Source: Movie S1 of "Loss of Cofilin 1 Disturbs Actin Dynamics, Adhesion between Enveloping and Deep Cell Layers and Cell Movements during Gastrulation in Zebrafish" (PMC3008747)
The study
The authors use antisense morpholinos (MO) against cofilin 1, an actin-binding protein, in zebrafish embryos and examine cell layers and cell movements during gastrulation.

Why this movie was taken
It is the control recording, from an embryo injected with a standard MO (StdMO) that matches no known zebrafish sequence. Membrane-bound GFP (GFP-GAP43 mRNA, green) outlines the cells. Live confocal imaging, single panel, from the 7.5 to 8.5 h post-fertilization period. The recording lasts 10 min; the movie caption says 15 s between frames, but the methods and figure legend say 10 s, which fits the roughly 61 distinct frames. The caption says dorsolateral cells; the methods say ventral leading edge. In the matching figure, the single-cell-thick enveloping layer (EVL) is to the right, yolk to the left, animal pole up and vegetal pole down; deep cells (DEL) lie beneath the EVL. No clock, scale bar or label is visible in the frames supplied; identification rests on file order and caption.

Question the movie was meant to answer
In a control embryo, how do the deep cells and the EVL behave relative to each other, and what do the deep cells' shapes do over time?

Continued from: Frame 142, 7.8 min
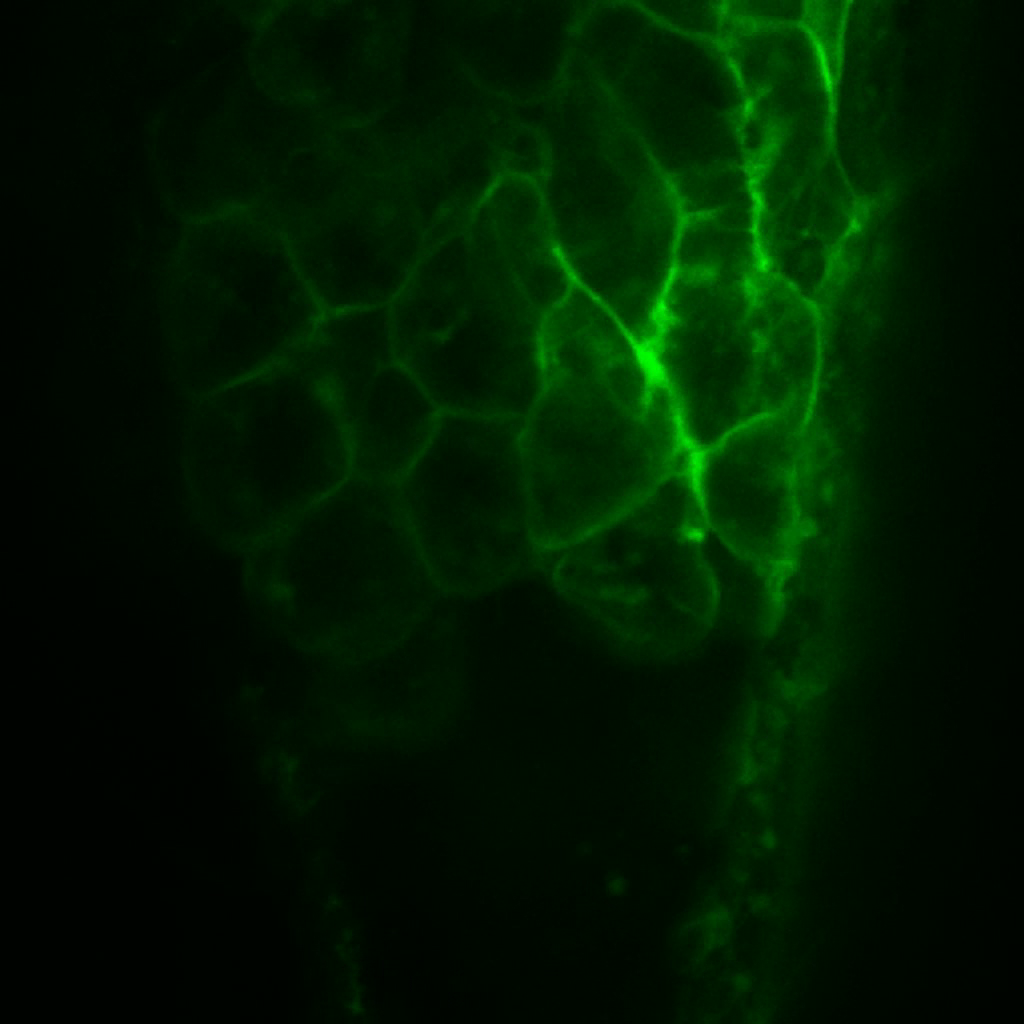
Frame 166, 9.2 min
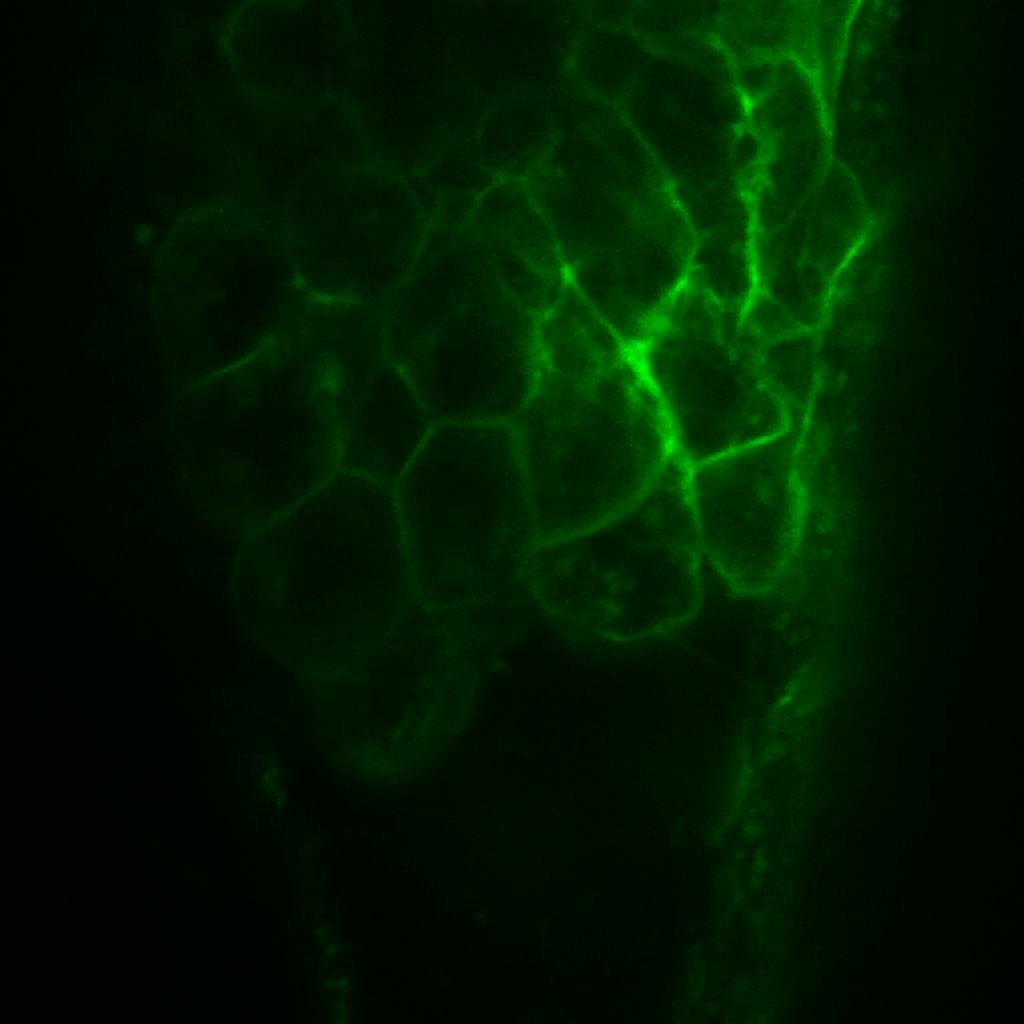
Deep cells at the vegetal front remodel their surfaces quickly. The vesicle-filled leading cell pushes out a smooth, round lobe from its yolk-side vegetal edge at 8.0 min. It is sharply outlined by 8.2 min, about two-thirds as wide as the cell, and merges into a broad front by 8.5–8.7 min. A lobe this brief and smooth could be a large bleb, driven by pressure where the cortex weakens, though a depth shift could mimic it. The bright knob behind the cell fades as its edge settles against the deep cell on its EVL side, and the long strand toward the EVL is visible again.

Farther yolkward, a rounded deep cell that had been a faint blur sharpens from about 8.8 min. It is now the most vegetal deep cell in view, with bright, folded-looking membrane at its front. It may be advancing into the plane from another depth, or the plane may have shifted.

One cell behind the leading cell, a deep cell loosens its animal-side and EVL-side contacts. A scalloped membrane appears on its animal side from 8.5 min. By 9.2 min a folded, hooked membrane lies between it and the smooth EVL line, suggesting that slack membrane is peeling away, although a new focal plane may reveal it. Its vegetal border lengthens and stays bright, so adhesion to its neighbour persists. That neighbour's pointed tip rounds up beside the EVL.

Neither layer clearly outruns the other.

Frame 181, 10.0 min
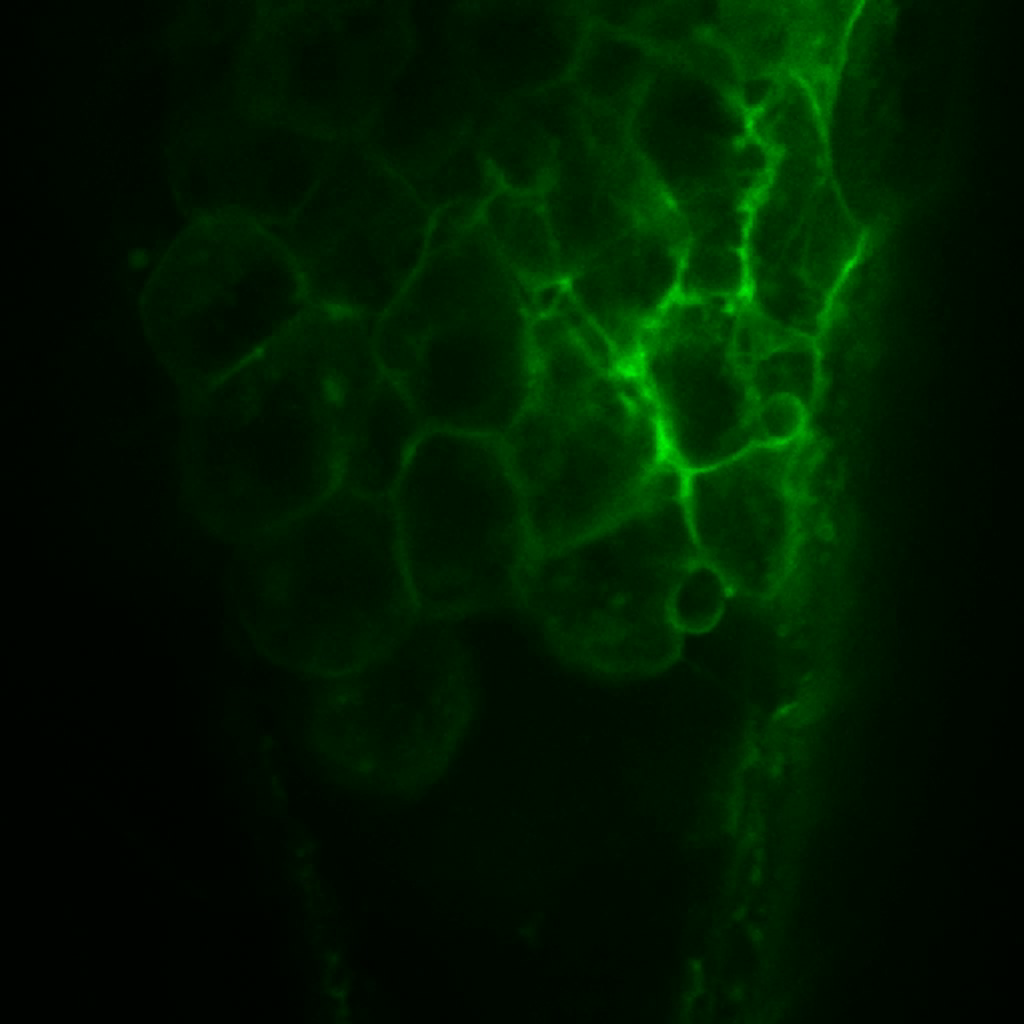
Deep cells near the EVL produce two small round membrane rings, probably blebs, at contacts that had just been remodelling. Neither is sharply outlined 10 s before it appears at 10.0 min. That speed suggests pressure pushing membrane out where it has come loose from the cortex. One, about a third as wide as the vesicle-filled leading cell, lies between that cell and the deep cell beside the EVL. A notch had opened there from about 9.5 min as the neighbour's corner drew to a point, and a faint rounded body already fills it by 9.8 min, so this bulge may have grown or moved into the plane. The other sits at the EVL end of the border one cell farther back. Which cell made each ring is unclear, and vesicles or protrusions cut in cross-section could look similar.

That border had straightened and reached the EVL by about 9.5–9.7 min, so the loosening there was at least partly reversible. The long strand still leaves the leading cell toward the EVL at 10.0 min, about 8 min after it formed. The leading cell's front pushes a little farther vegetally while EVL and deep-cell junctions shift slightly together. Over the whole recording, this control tissue remains cohesive while deep cells repeatedly reshape and remake contacts.

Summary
During epiboly the EVL spreads over the yolk as a tight sheet, while deep cells beneath it must stay cohesive yet rearrange. They probably do so by balancing cortical actomyosin tension against adhesion, largely through E-cadherin. Membrane GFP shows contacts changing within tens of seconds. The vesicle-filled leading cell touches the EVL at 0 min, is separated by a slit at 0.7–1.0 min, lies flat against it by 1.5 min and rounds away by 2.2 min. A fine strand left in the gap, probably a tether, persists with brief fading to 10.0 min. Behind it, a small deep cell fades from the plane (2.5–4.5 min) while a wedge-shaped cell becomes outlined against the EVL (from about 3.3 min). A triangular compartment, probably a cell tip, lies between these cells from 4.5 min and is reduced to a faint wedge by 7.8 min. The leading cell pushes out a large round lobe at 8.0–8.5 min, and two smooth rings, probably blebs, appear beside the EVL at 10.0 min. The tissue edges vegetally throughout and never falls apart.

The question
The movie answers partly. For shape, the answer is clear: control deep cells repeatedly round, flatten, taper and remake contacts without losing cohesion (2.2, 5.8, 7.8 min). Bleb-like bulges are occasional: one large lobe (8.0–8.5 min) and two rings (10.0 min). For relative movement, the layers broadly advance together. An EVL junction far ahead and the leading cell's front each move about a third of that cell's width in the first 4.7 min, and over 10 min the front and an outer EVL landmark each move roughly half a width or slightly more. Two differences stand out. A junction just inside the EVL starts level with that outer landmark and moves nearly twice as far, about one cell width, which suggests local sliding or stretching. The deep front farther yolkward advances only about half as far as the leading cell. Depth shifts and uncertain junction identity prevent a firm conclusion. The role of cofilin cannot be read from this control alone; in the study's one knockdown recording deep cells look rounder and more loosely packed, but the region differs.

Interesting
1. A border just beneath the EVL, smooth at 0 min, is beaded and spiky by 7.8 min, with fine strands fanning beside it. The contact may be peeling into discrete adhesions, with retraction fibres. Alternatively, these are EVL basal protrusions, which wild-type EVL cells extend along their neighbours during gastrulation (PMC2700972). I am fairly sure of the roughening, less of its cause; light damage is possible. Test with mosaic membrane labelling to find the owner, plus E-cadherin and actin reporters at lower light dose.

2. The wedge-shaped cell takes its place against the EVL as the small cell beside it leaves the plane, so the cells touching each other there change. This could be radial intercalation. A narrow profile in the same place at 0.5 min suggests the cell was already nearby. My confidence is low to moderate, because depth is not recorded. Test with mosaic labelling and fast z-stacks.

3. Both rings at 10.0 min sit at contacts that had just been remodelling, so weakened membrane–cortex attachment may favour blebs there. In zebrafish mesendoderm progenitors, reducing that attachment increases blebbing (PMC2994655). My confidence is moderate to low from two events and one time point. Test with simultaneous membrane and F-actin imaging: a bleb should begin actin-poor, then regain cortex. Active ezrin should suppress it.

